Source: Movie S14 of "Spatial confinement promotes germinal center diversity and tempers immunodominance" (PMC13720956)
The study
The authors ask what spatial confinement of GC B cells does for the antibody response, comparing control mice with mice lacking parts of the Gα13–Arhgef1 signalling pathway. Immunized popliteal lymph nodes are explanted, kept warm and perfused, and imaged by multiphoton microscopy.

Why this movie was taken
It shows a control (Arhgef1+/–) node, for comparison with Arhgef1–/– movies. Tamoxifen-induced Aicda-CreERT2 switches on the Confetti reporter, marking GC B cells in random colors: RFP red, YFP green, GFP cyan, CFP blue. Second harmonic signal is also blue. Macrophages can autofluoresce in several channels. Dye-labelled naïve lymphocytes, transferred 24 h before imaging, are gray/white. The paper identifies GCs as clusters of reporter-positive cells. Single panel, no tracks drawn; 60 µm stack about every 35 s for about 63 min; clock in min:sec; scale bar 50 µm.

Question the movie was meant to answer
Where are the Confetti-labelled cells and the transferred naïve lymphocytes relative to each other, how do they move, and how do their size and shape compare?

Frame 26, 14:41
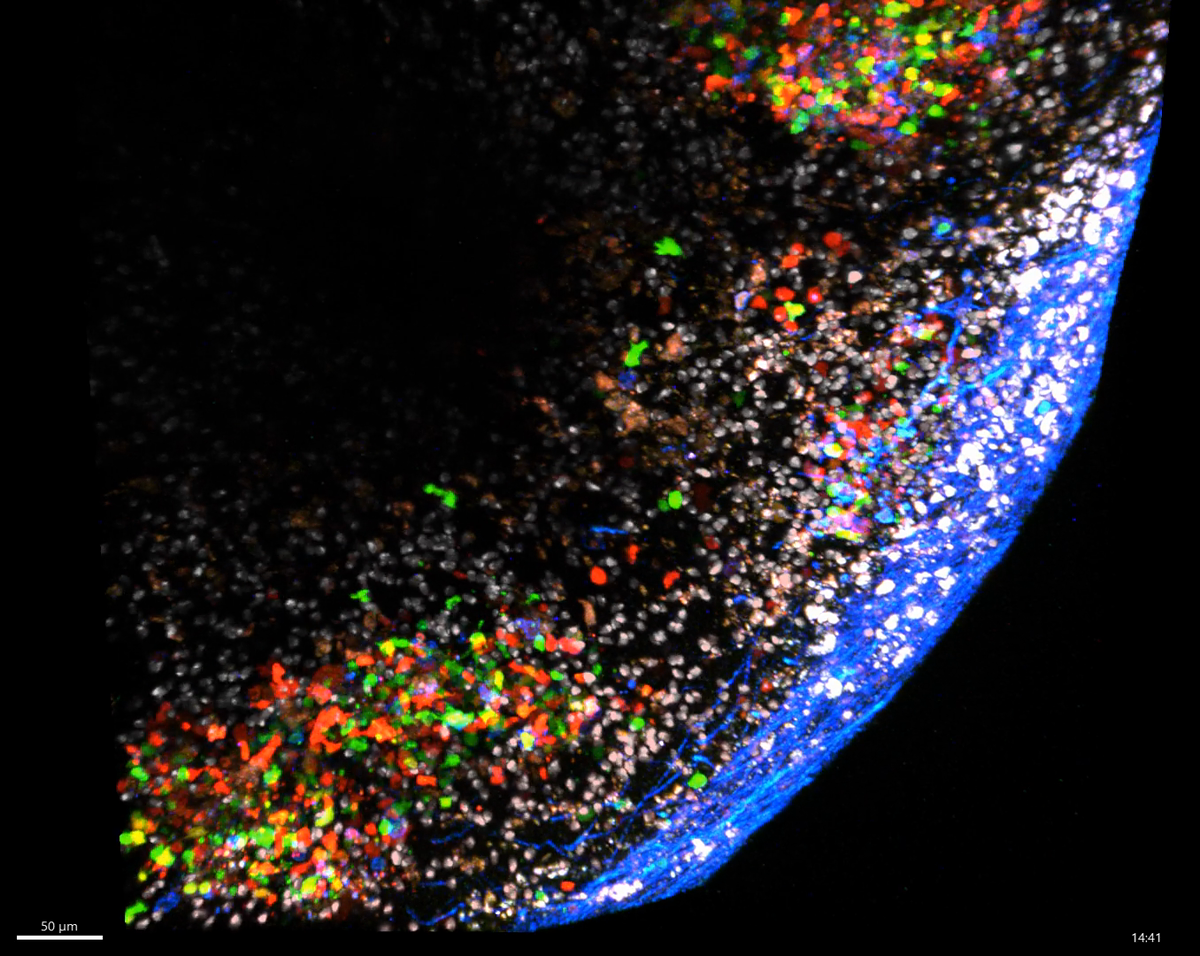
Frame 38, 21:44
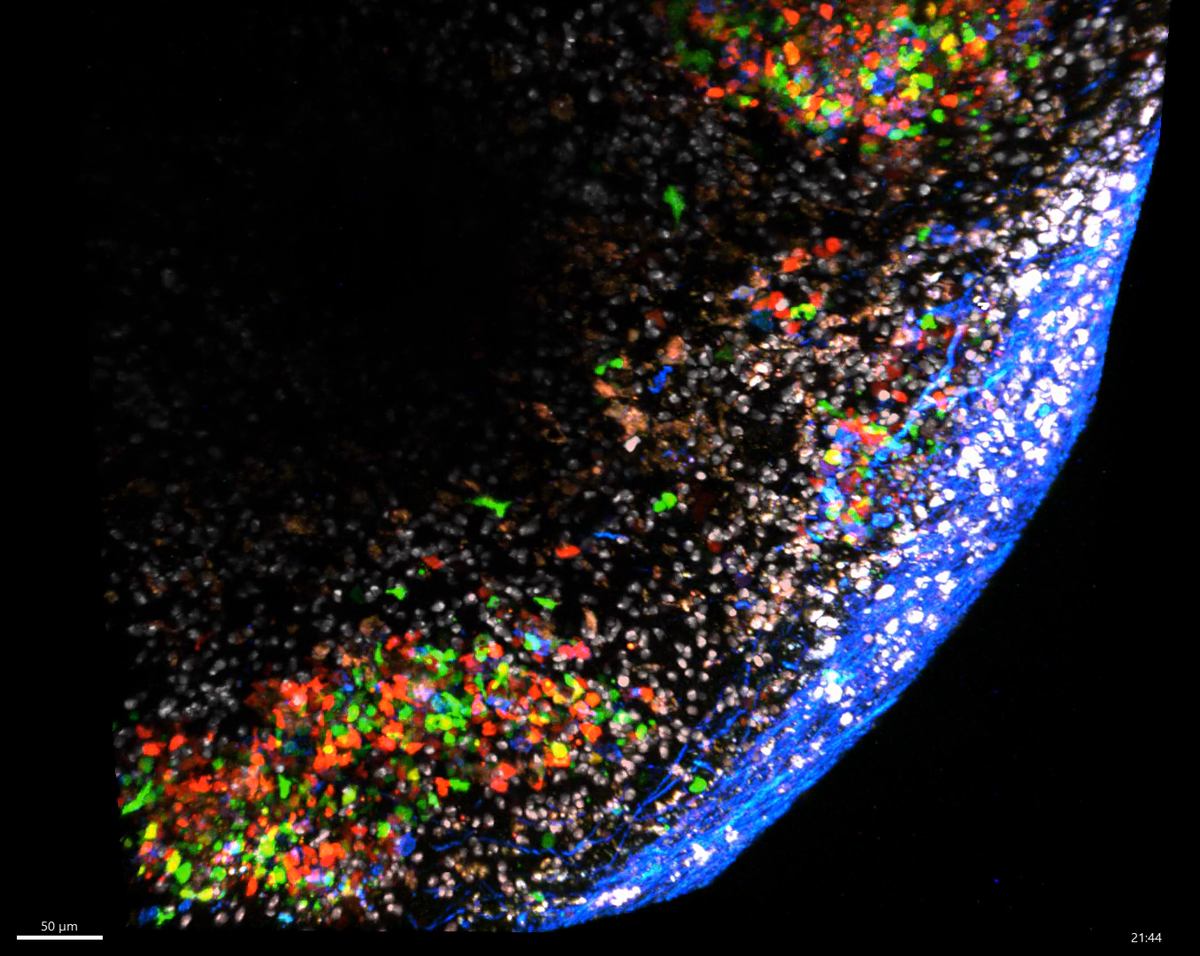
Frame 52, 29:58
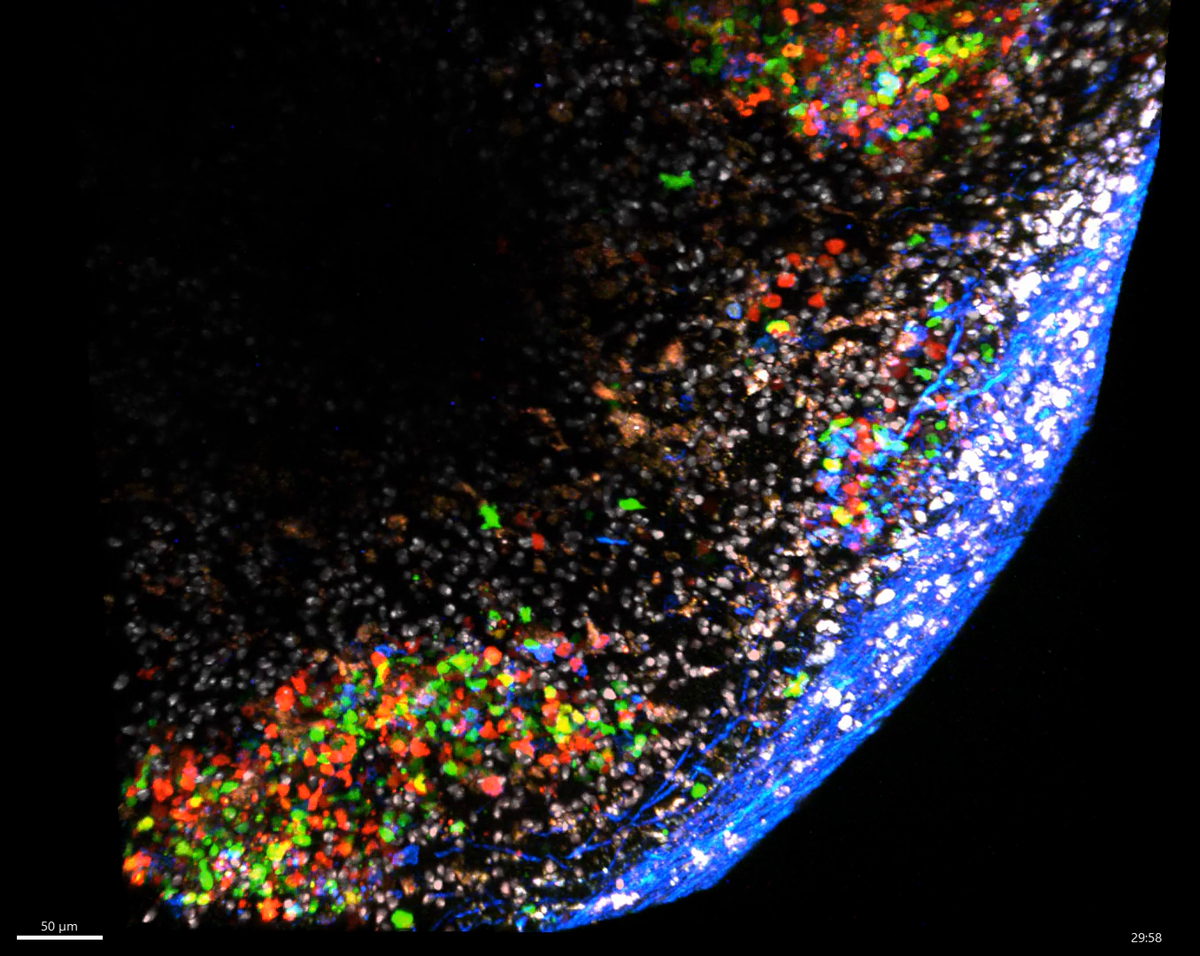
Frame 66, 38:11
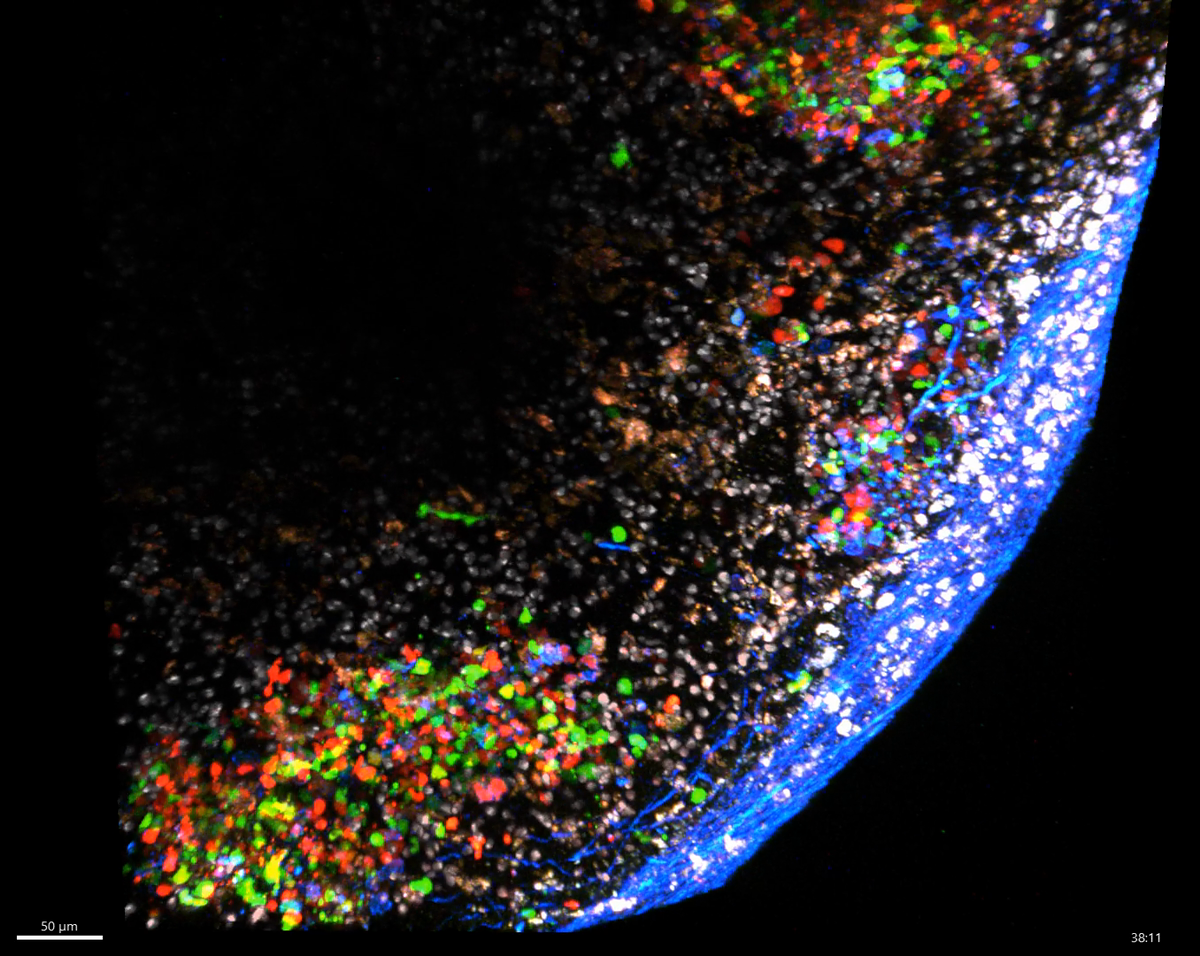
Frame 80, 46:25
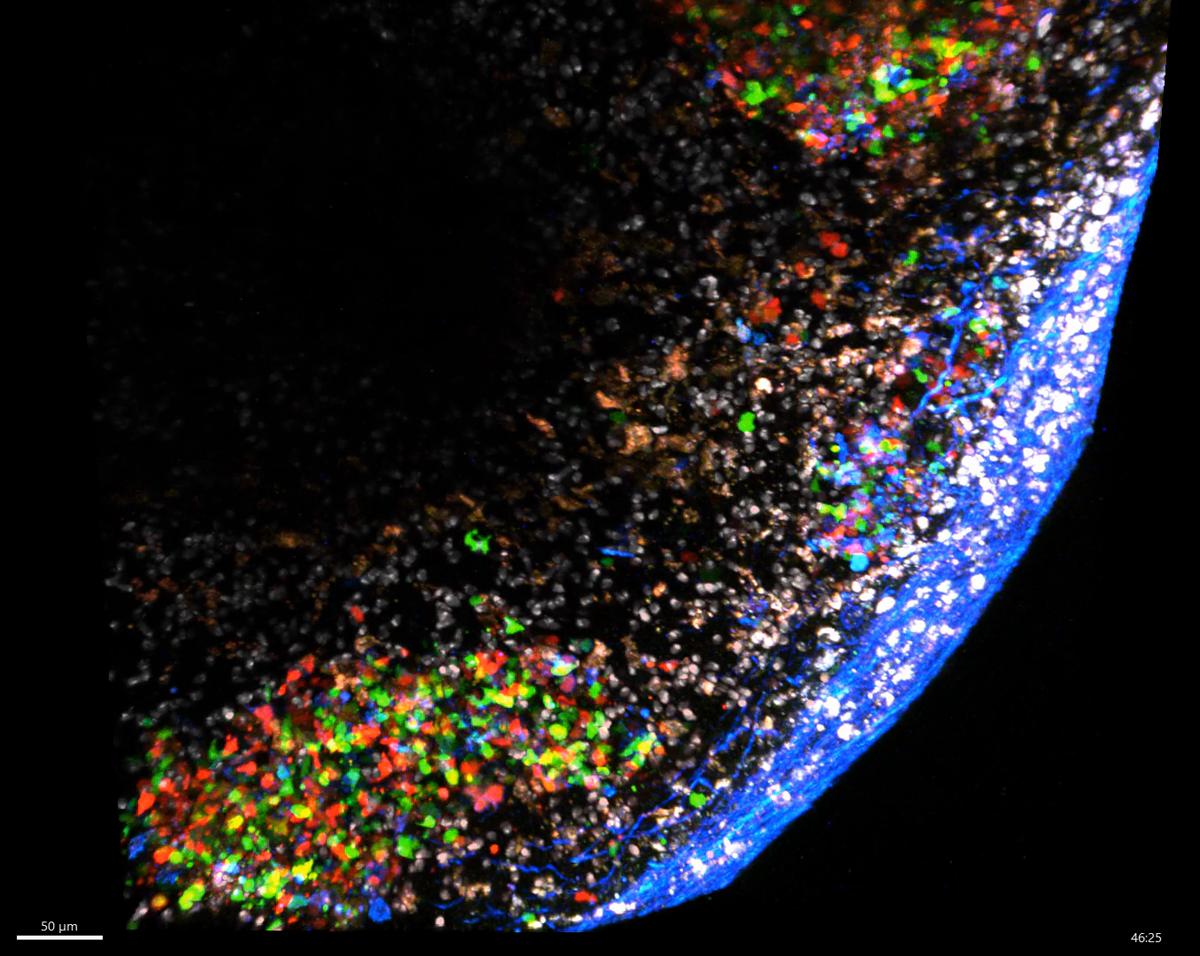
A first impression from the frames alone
A stretching cell shows site fidelity: repeated excursions, mostly along one axis, return it to the same spot. The notes follow its separate stretches, but the whole series suggests a home position. From about 11 min to the end it elongates again and again (reported up to 30-40 µm), mostly roughly parallel to the GC flank, yet after tissue drift it ends near where it was at about 20 min. A randomly wandering lymphocyte would be expected to drift off. Possible causes are a fixed tether at the rear, a narrow linear track (reticular fibre, conduit, vessel wall or sinus), or a cell that is not a B cell, such as a macrophage carrying signal. Its length is unusual for a lymphocyte. The repeated return is seen; the tether or track is inference.

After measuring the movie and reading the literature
Long stretching immune cell, no proven home spot
One labelled cell beside a germinal center stretches seven times, to as much as 39 µm and always along roughly the same direction, but after correction for tissue drift it does not return to exactly one spot, and it stays no closer to home than a random walk built from its own steps.

What could not be tested comes first: depth, cell lineage, stromal or vessel markers, and weak confinement. Cause and cell type therefore remain inference.

The cell is real and striking. A single YFP-positive cell enters the projection at frame 20 on the deep side of the lower germinal center and is followed in 87 of 87 frames from 21 to the end. It lengthens repeatedly, to 39 µm at most, with a median of 23 µm and 38% of frames above 25 µm. Seven of seven long episodes lie 6-39 degrees below the horizontal (R=0.92, p=0.0004 if independent, which is doubtful). Stretching and a common axis are confirmed for this one cell.

The 'home position' is not. In the frame of the surrounding autofluorescent macrophages (which agrees with a second-harmonic fibre in y and within about 8 µm in x), the cell runs about 50 µm, shuttles until about frame 75, then shifts 10-15 µm sideways and remains there. It ends 17-19 µm from its place at 20 min and has two occupancy foci. Walks built from its own steps with random directions spread just as little (observed radius of gyration 10.9 µm; simulated medians 9.7-12.2; P=0.36-0.67). That test detects tight simulated tethers but misses weak ones. Some measurements favour loose retention: mean squared displacement stops rising at long lags, later steps are slightly anti-correlated, and the whole footprint holds more macrophage signal than its surroundings (6.0 vs 2.5), although its core does not (1.9).

A rear tether is contradicted, since both ends travel. A single fine track is unlikely, given two foci, forks and no second-harmonic fibre, but the axis is near the local macrophage grain of 16 degrees, so a guide without second harmonic remains possible. A macrophage is disfavoured: the signal is green alone and the cell moves at 4.6 µm/min among brown cells that stay put.

Of 25 tracks outside the clusters, two stretched repeatedly; the second, similar in area and 37 µm at its longest, travelled about 97 µm. So stretching and staying come apart in one of two cells. Other movies could not test this, because cells merge in crowded zones.

The paper did not track this movie; its figure could not be opened. It reports large, less spherical Confetti cells outside germinal centers, which suits an activated B-lineage cell. Pausing and returning emigrant B cells are published at the subcapsular sinus. The most economical reading is an ordinary motile cell of unusual length, with site fidelity undemonstrated.

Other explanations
1. Linear guide (fibre, conduit, vessel wall): about 15%. For: 7 of 7 axes in 33 degrees, matching grain. Against: two parallel foci 10-15 µm apart, forks and bends (frames 29-31, 63, 80), no second-harmonic fibre beneath; conduits without second harmonic are not excluded. 2. Loose retention by a macrophage or stromal niche: about 14%. For: MSD plateau, weak negative correlation, brown signal 6.0 in the footprint against 2.5 around it. Against: core of footprint 1.9; random-walk null not rejected. 3. Macrophage or dendritic cell carrying signal: about 7%. For: branched outline. Against: green without the multichannel brown signal; moves at 4.6 µm/min while the neighbouring brown cells stay put. No marker. 4. Fixed rear tether: about 3%. Against: both ends travel, whole cell moved 50 µm and later sideways. 5. Different cells in turn: about 1%; 87 of 87 frames linked.

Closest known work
PMC9072412 (nearest; passages read): GC-emigrant memory B cells pause at subcapsular sinus macrophages and return toward the GC. Same: labelled cell outside a GC near macrophages, reversing. Differs: sinus side, not deep side; lineage unproved here. PMC13720956 (source, passages read): large, less spherical Confetti+ cells outside GCs; no single-cell reversal. PMC11466647 (passages read): marrow plasma cells include sessile and migratory subsets; other tissue, no stretching along an axis in the passages read. PMC2933709 and PMC4755752 (abstracts only): reticular network as lymphocyte path; confined T-cell motility. Left as new: only one cell's seven stretches along one axis near the local grain.

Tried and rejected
Duplicate or spliced frames: none; frame differences 8.8-10.7. Split identity: rejected. Random-walk null with 1-, 3-, 5- and 8-step blocks, full track and from frame 35: not rejected; power checked. Fixed end: rejected. Naive-cell-free corridor: none (0.036 in footprint, 0.036 around it). Whether the green cell at upper left in frames 1-14 is the same cell cannot be settled; it fades at frames 15-19. Automated counts in S13, S7, S8 are not evidence of repetition: a check shows crowded, merging cells. The first version of that search gave no output. A drift-estimation script failed once and was rerun. The second cell's 97 µm is not drift-corrected; drift was downward while it moved up, so correction would increase it.

